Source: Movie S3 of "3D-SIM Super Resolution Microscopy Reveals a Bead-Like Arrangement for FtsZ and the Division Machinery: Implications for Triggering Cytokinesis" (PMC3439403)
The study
The authors use 3D structured illumination microscopy (3D-SIM) to examine how FtsZ, the tubulin-like protein that forms the Z ring at the division site, is arranged in Bacillus subtilis and Staphylococcus aureus, and use time-lapse imaging to follow it in live cells.

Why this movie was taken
It is a whole-field time-lapse of live, rod-shaped B. subtilis strain SU570, in which ftsZ-gfp replaces the native gene under its own promoter, so all FtsZ carries GFP. Cells were grown in Penassay broth (PAB) at 30°C. Grey/white signal is FtsZ-GFP; cell outlines are not shown. Ring-shaped signals are Z rings, seen in a tilted 3D rendering. Fast 3D-SIM (OMX Blaze), one image every 5 s for 1 min (12 frames). Axes are in µm (X about 20–38, Y about 15–31, Z from 0 to above 1); the coloured bar at lower right marks time. Whether intensity was corrected for bleaching is not stated for this movie.

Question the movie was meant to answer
How do the distribution and intensity of FtsZ-GFP within Z rings, and the size of the rings, compare from frame to frame over about one minute?

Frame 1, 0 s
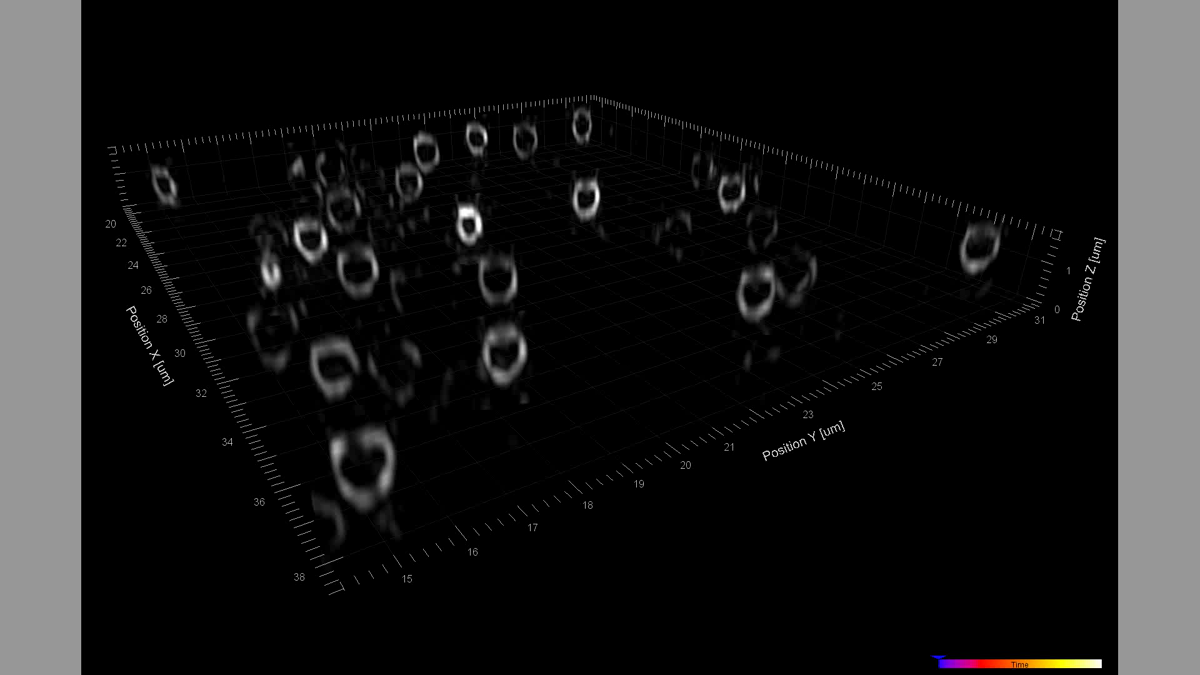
Each ring here is the division machinery of one live *B. subtilis* cell: FtsZ, a tubulin-like GTPase, has polymerised under the membrane into a Z ring that encircles the unlabelled rod, usually at midcell. From other work, FtsZ forms short, GTP-bound protofilaments that membrane anchors such as FtsA hold at the surface. GTP hydrolysis keeps subunits exchanging with the cytoplasm within seconds, and the ring recruits the enzymes that build the septum. Because all FtsZ carries GFP, brightness around a ring reports roughly how much FtsZ sits there. Imaging every 5 s should test whether that arrangement is fixed or remodels, and whether ring size changes over a minute.

At the start, the cells hold Z rings in a range of states. Many are complete or nearly so, yet FtsZ is spread unevenly along them: the large foreground ring has dense arcs separated by dim stretches, and the ring just behind it has a break low on its right flank. Lower axial resolution may exaggerate some of this. Faint, broken arcs elsewhere are probably assembling rings or rings with little FtsZ, though some may be poorly captured. The compact, very bright ring in mid-field looks only about two-thirds as wide as neighbours at similar depth, so perspective alone does not explain its size. It could be constricting and concentrating FtsZ, but an oblique view also narrows a ring, and a single frame cannot show constriction.

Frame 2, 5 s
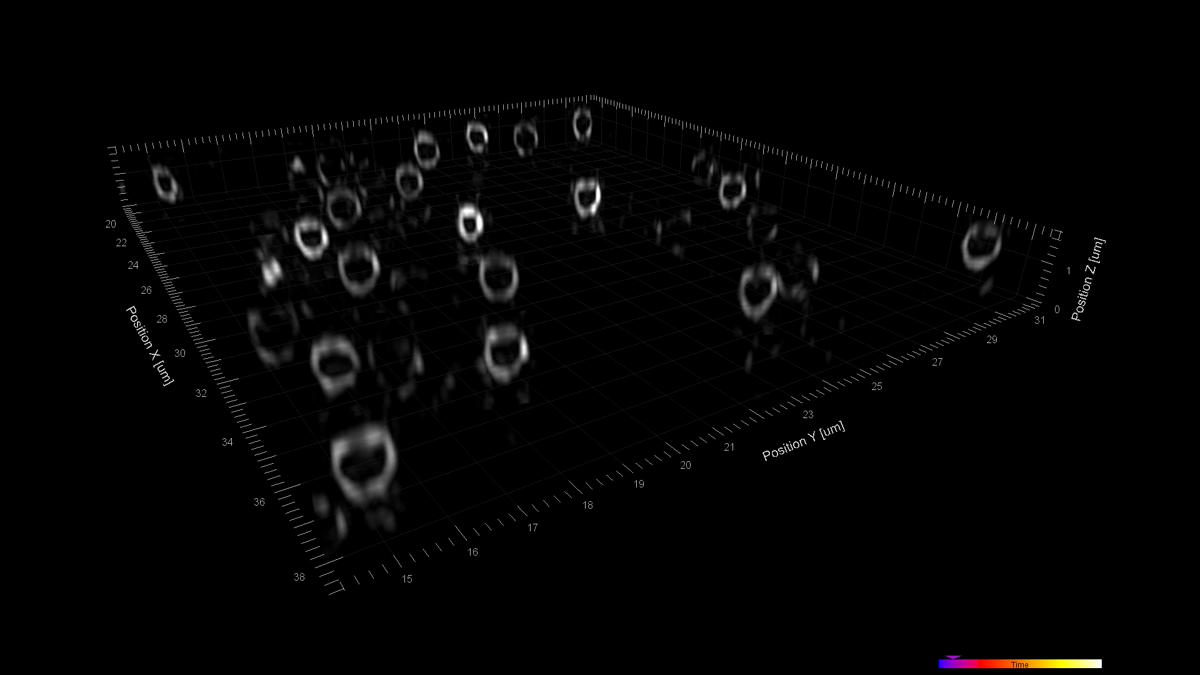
FtsZ appears to be redistributing within Z rings whose position and diameter hold steady. In the large foreground ring, the dim stretch at the top has filled in while the side arc has become less dominant, so the ring looks more continuous. Two other rings, one in the middle of the field and one farther back, now carry a denser patch along one side. Gains in some arcs alongside losses in others are not what uniform bleaching would give. They fit protofilaments shedding subunits in one place and polymerising or being captured in another, probably through the GTP-driven exchange already described, with no need for the ring to tighten.

The faintest structures changed too: several weak arcs, including the one beside a brighter ring at the right, have broken into separate spots. This could be loss of sparse FtsZ, but weak signal is where reconstruction noise matters most. One 5 s step cannot separate turnover from that flicker; later frames must show whether these patches persist or move.

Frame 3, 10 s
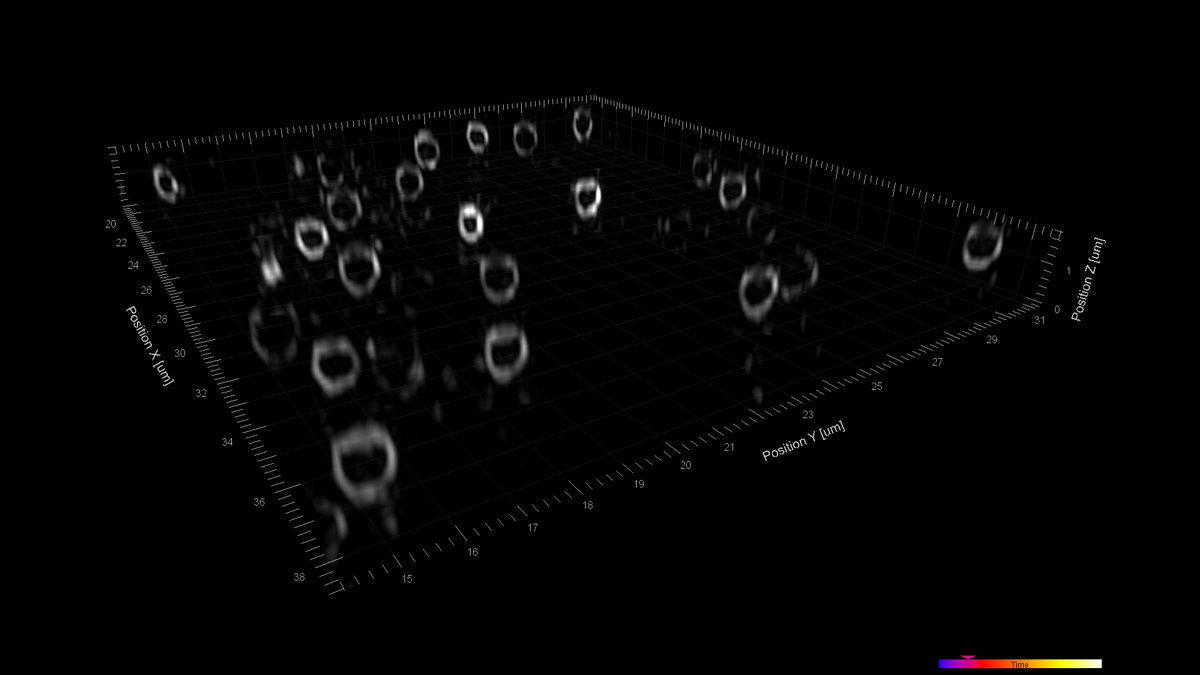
FtsZ keeps redistributing within Z rings that hold their position and diameter, and at least one dense patch proves short-lived. The mid-field ring that had a dense patch along one side at 5 s has lost most of it, leaving FtsZ more evenly spread, while the bright ring farther back keeps its heavy side. Loss in one ring but not the other argues against simple bleaching. In other work, FRAP puts FtsZ turnover in *B. subtilis* rings at roughly 8 s, fast enough for a patch to dissolve between frames. Treadmilling could also shift it, but no directed movement is visible here.

Several sparse structures now look more ring-like. The arc beside the ring at the right has rejoined into a curve, and a faint ring near the left edge is more complete. That weakens my suggestion of FtsZ loss there: these are probably thinly populated rings whose weak signal fluctuates around the detection limit, though some could be gaining FtsZ.

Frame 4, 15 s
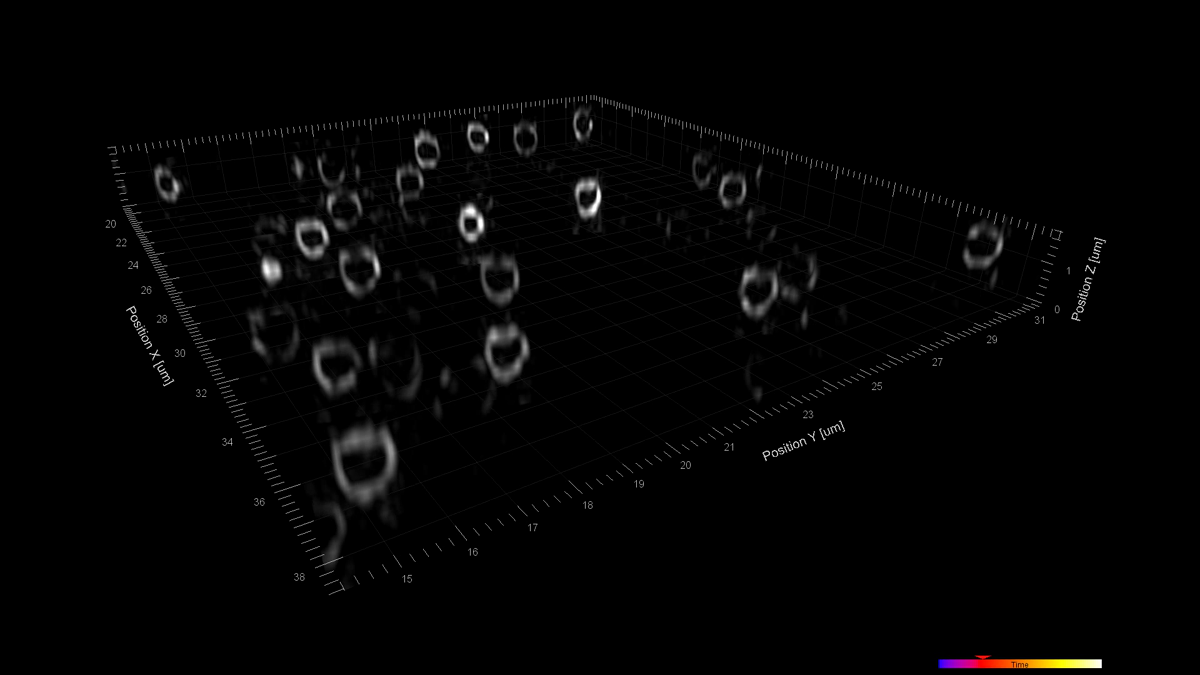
FtsZ is opening and filling gaps within single Z rings while their overall size holds. The ring just behind the large foreground one began with a break low on its right flank and was nearly closed at 10 s. Its right side has since thinned and the gap has reopened, with a second thin place at the base, while the left arc stays dense. Its neighbour to the right has become more beaded, with the band across its top split into two clumps. Loss confined to certain arcs points to local protofilament disassembly outpacing recapture, probably with subunits returning to the cytoplasmic pool; whether they rejoin the same ring cannot be seen. Reconstruction flicker could contribute, so the gap needs to persist or refill in later frames.

At the left, a streaked, compact FtsZ structure now appears as one dense spot. It may be a nearly closed ring late in division, but constriction takes about 15 min even in fast-growing *B. subtilis* at 37°C (PMC8079713), so this 5 s change is more likely FtsZ rearrangement, slight cell movement or a reconstruction effect.

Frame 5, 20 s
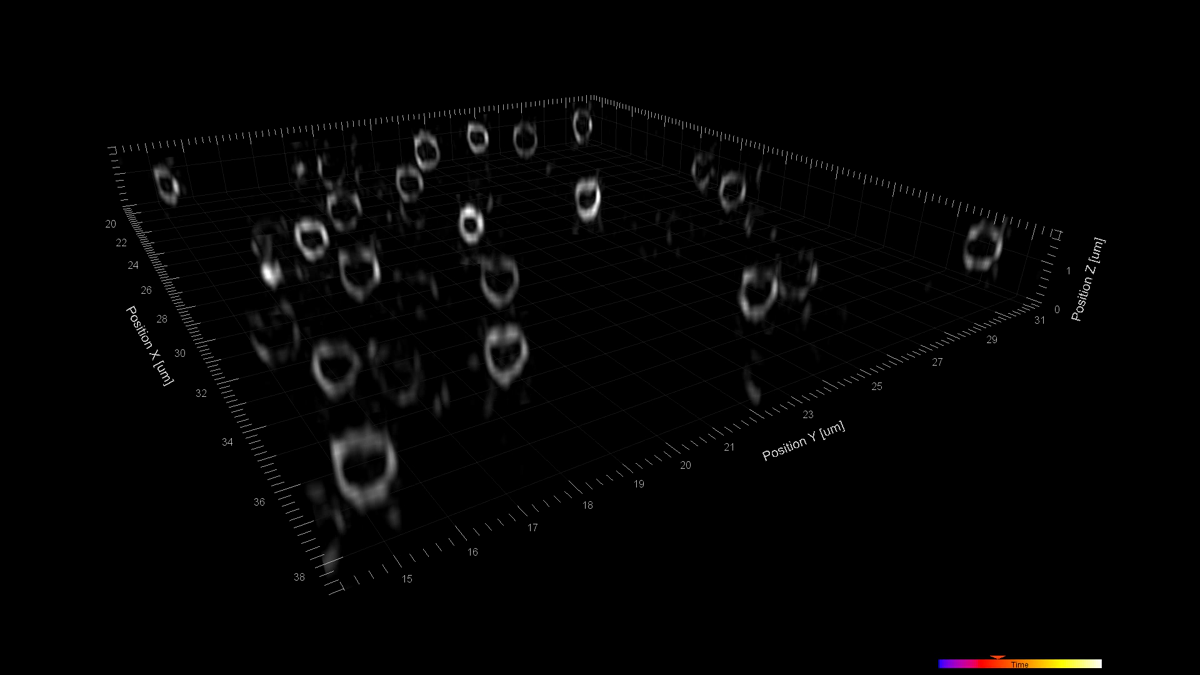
The gap that reopened at 15 s in the ring behind the large foreground one has closed again. FtsZ thinly lines its lower right flank, and the left arc remains its denser side. Local regrowth or recapture of protofilaments could refill a gap this fast, but so brief a gap could also be reconstruction flicker, so it is weaker evidence for disassembly than I suggested. The compact mid-field ring is slightly more even, with less emphasis on its top and right side, while the bright ring farther back keeps its heavy right side. FtsZ density therefore seems to vary faster in some arcs than others, with no measurable tightening.

Sparse structures do not change in step. The thin arc at the near corner has fragmented, whereas the sparse ring beside the refilled one keeps a faint, patchy U-shaped outline with a clump at its base. The compact spot at the left now tapers into a faint strand, so it may be a dense part of a partial or tilted ring rather than a nearly closed one.

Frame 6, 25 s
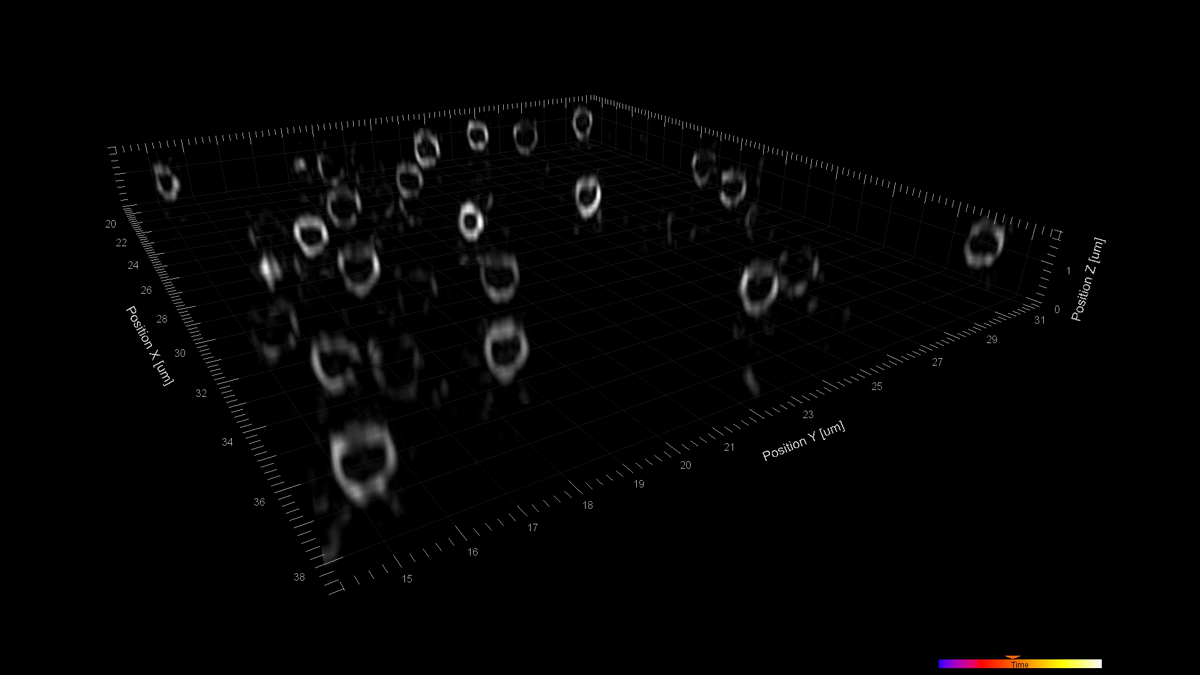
FtsZ has thinned again in the same arc of the ring behind the large foreground one: the lower right flank that refilled by 20 s is open, while the left arc stays dense. A gap recurring on one flank makes pure random flicker less likely than I suggested at 20 s. That arc probably holds few protofilaments, so modest subunit turnover, or reconstruction noise near the detection limit, can push it in and out of view.

FtsZ in neighbouring rings shifts differently. The foreground ring's base has split into two clumps, while the ring to the right of the gapped one now has a more continuous band across its top. The sparse ring beside the gapped one gains a more continuous base between its two sides, so even thinly populated rings can add or recover FtsZ signal. The dense spot at the left is now two adjacent streaks, further weakening the nearly closed ring idea. Ring diameters hold, so this remodelling proceeds without detectable constriction.

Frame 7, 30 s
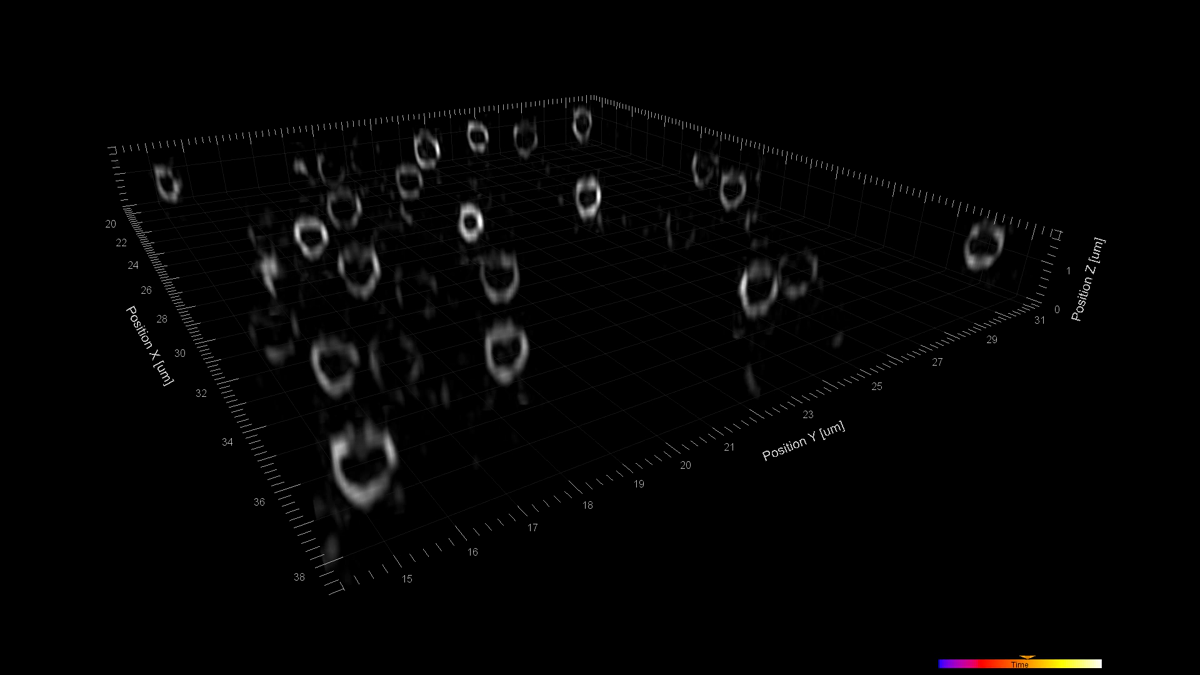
FtsZ is again being redistributed around Z rings of steady diameter, and in the foreground ring gain and loss occur together. The two clumps at its base have merged into one thick, continuous arc, while the band across its top has thinned and split. Opposite changes within one ring cannot come from uniform bleaching and fit local subunit exchange, though whether FtsZ moved from top to base cannot be seen. The upper arcs look diffuse in several rings, so poorer axial resolution probably makes the top change less reliable.

In the ring behind it, FtsZ has extended back up the lower right flank from the base, but a narrow break remains just below the right-hand arc. The gap has thus shrunk without closing, which fits a sparsely populated arc changing at its edges rather than progressive disassembly. Its sparse neighbour has lost its base and is left as two side arcs, whereas the faint ring beside the bright one at the far right has a fuller outline. The compact mid-field ring has lost density across its top, leaving its right side the heaviest, but is no smaller, so remodelling continues without measurable constriction.

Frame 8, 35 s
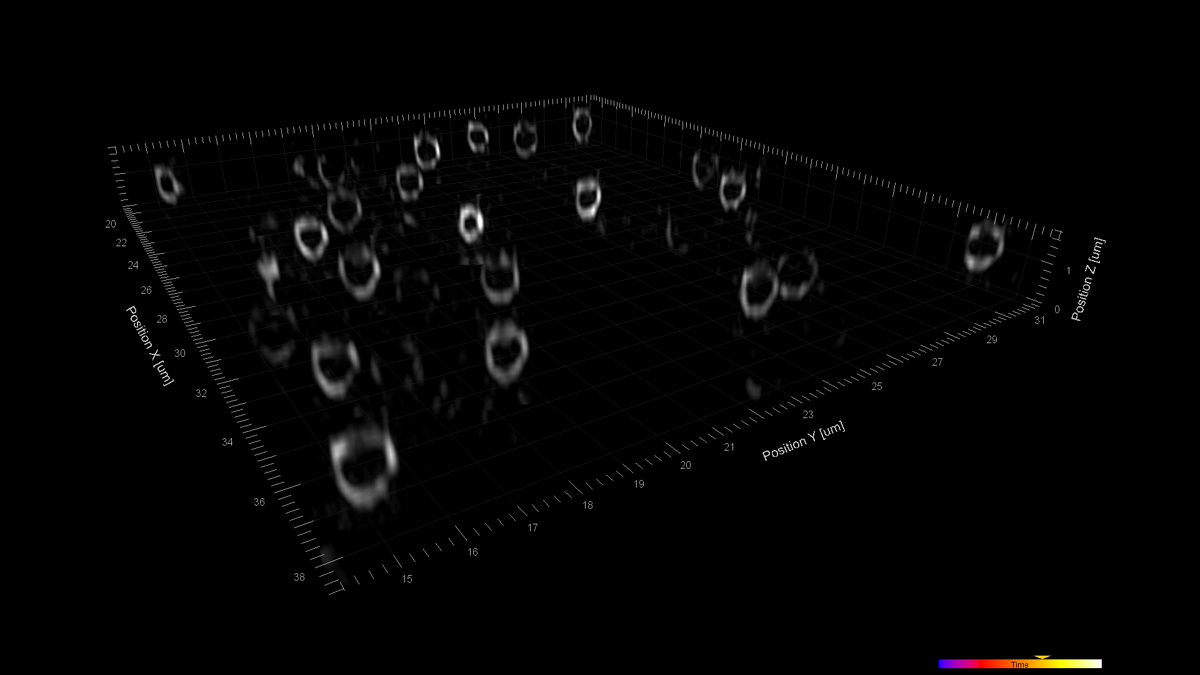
FtsZ keeps shifting between arcs of Z rings that hold their size, and the gain seen at 30 s is already reversing. In the foreground ring, the thick base has thinned and become uneven, while the split band across the top has smoothed into a faint haze. The left shoulder and right side stay dense, so some regions hold FtsZ longer than others.

In the ring behind it, FtsZ has piled up in the right-hand arc, now one of its brightest parts, while the flank below has thinned again. A dense arc forming directly above a sparse one suggests local exchange, since noise common to the whole ring would not favour one and starve the other. Its sparse neighbour is now only fragments. The faint ring at the left keeps a near-complete outline but only about half its starting signal, whereas the one at the far right is undimmed, so weak rings are not all fading together, although some bleaching remains possible.

In the compact mid-field ring, the two flanks have become denser as the top thinned, without measurable narrowing: local FtsZ enrichment does not require constriction.

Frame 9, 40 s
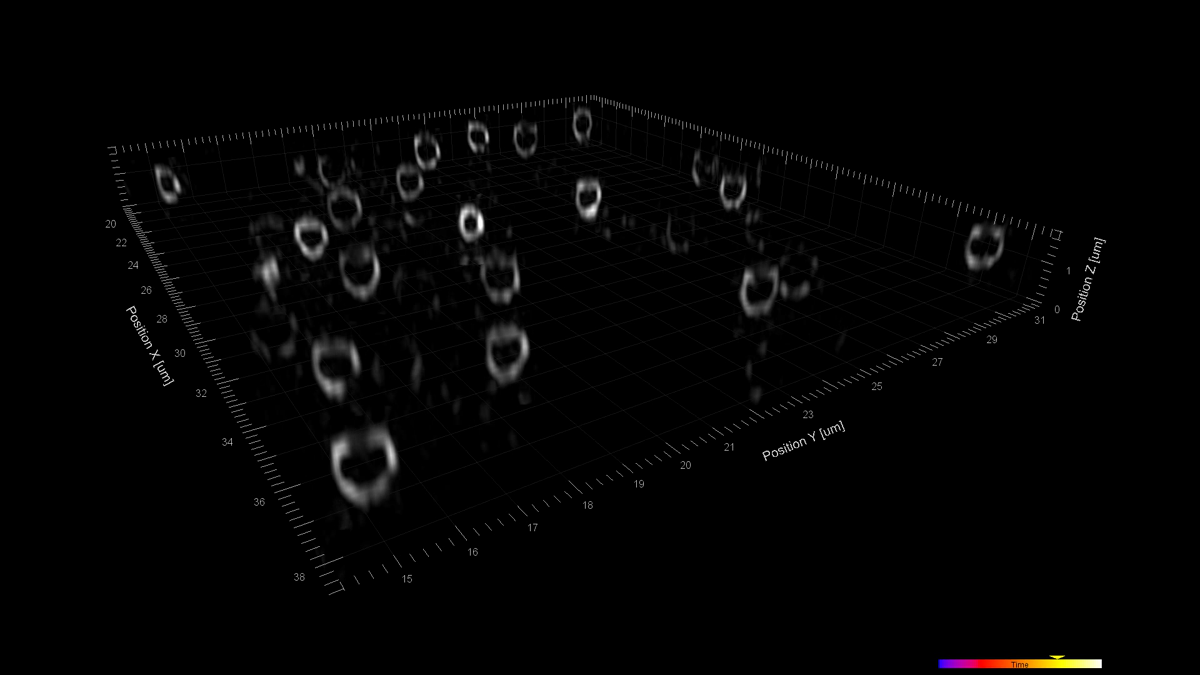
FtsZ remains in flux around rings of steady diameter, but one gap has now deepened. In the ring behind the foreground one, the lower right flank is open and wider than before, with the base ending in a dense clump, so a real shortage of protofilaments there is more likely, although two frames cannot show progressive disassembly. On the opposite side, the dense arc that sat on the left flank at 25 s has shifted through the lower left to the base, about 80° in 15 s. If the ring is about 0.9 µm across, that is roughly 40 nm/s, a little above the treadmilling speeds measured in *B. subtilis* (median 27–28 nm/s, PMC8079713). Treadmilling could therefore carry this patch, though successive exchange at neighbouring sites would look the same.

In the foreground ring, FtsZ has thinned at the middle of the top while the right shoulder thickened. Both flanks stay dense, so turnover probably continues within them without changing their net FtsZ content much.

The faint rings at the left and beside the bright ring at the far right have both broken into fragments. Signal across the field is down about 9% since the start, so mild bleaching is plausible. The compact mid-field ring keeps two dense flanks, without measurable narrowing.

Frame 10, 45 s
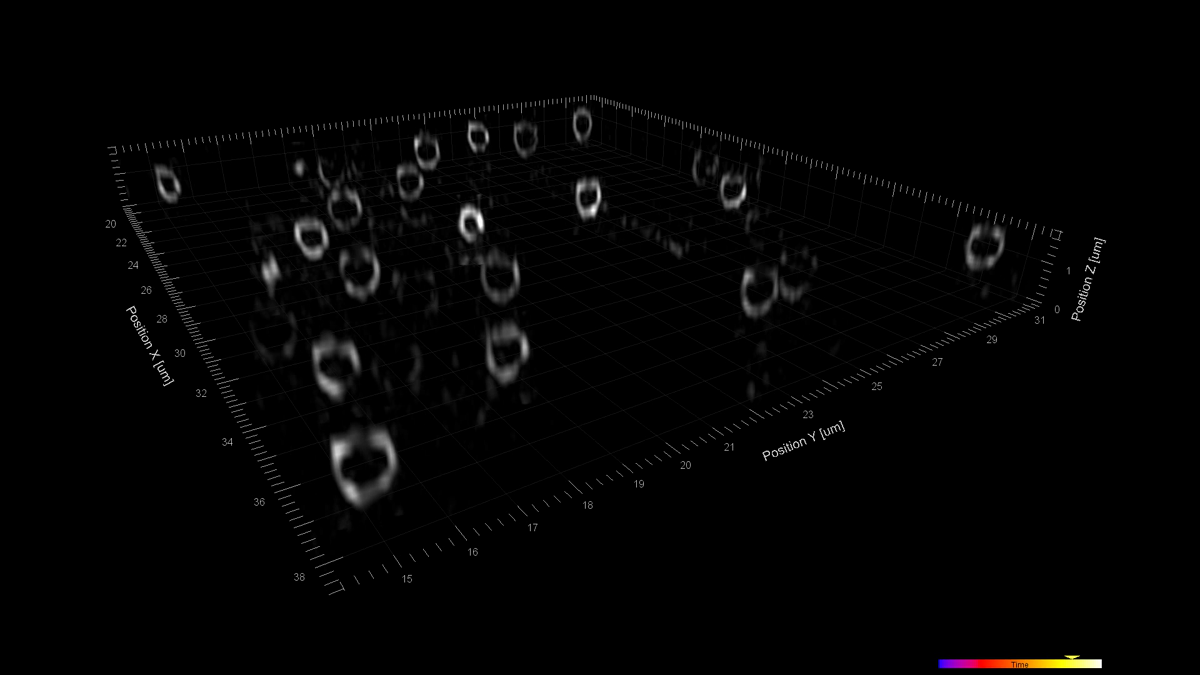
FtsZ is still being rearranged within Z rings of steady diameter, and the gap in the ring behind the foreground one has persisted. Its lower right flank remains nearly empty while the clump at its base has broadened into a dense lower left arc, and its right-hand arc above the gap stays dense. This strengthens the case for a real local shortage of protofilaments, with FtsZ probably retained or recaptured in the dense arcs on either side.

The compact mid-field ring has now opened at its lower right, although its upper right side stays dense. Even a strongly labelled ring can thus change locally, probably through subunit exchange, without measurable narrowing. In the foreground ring, FtsZ is denser at the lower left, while both shoulders persist beside a dim top.

The faint ring at the left traces a smoother outline but has dropped to about 30% of its starting signal, and the faint one at the far right is patchy and no brighter. The whole field has lost only about a tenth, and the foreground ring none, so uniform bleaching does not explain the left ring's loss. It may be losing FtsZ, or slight bleaching may push its weak signal below what reconstruction can recover.

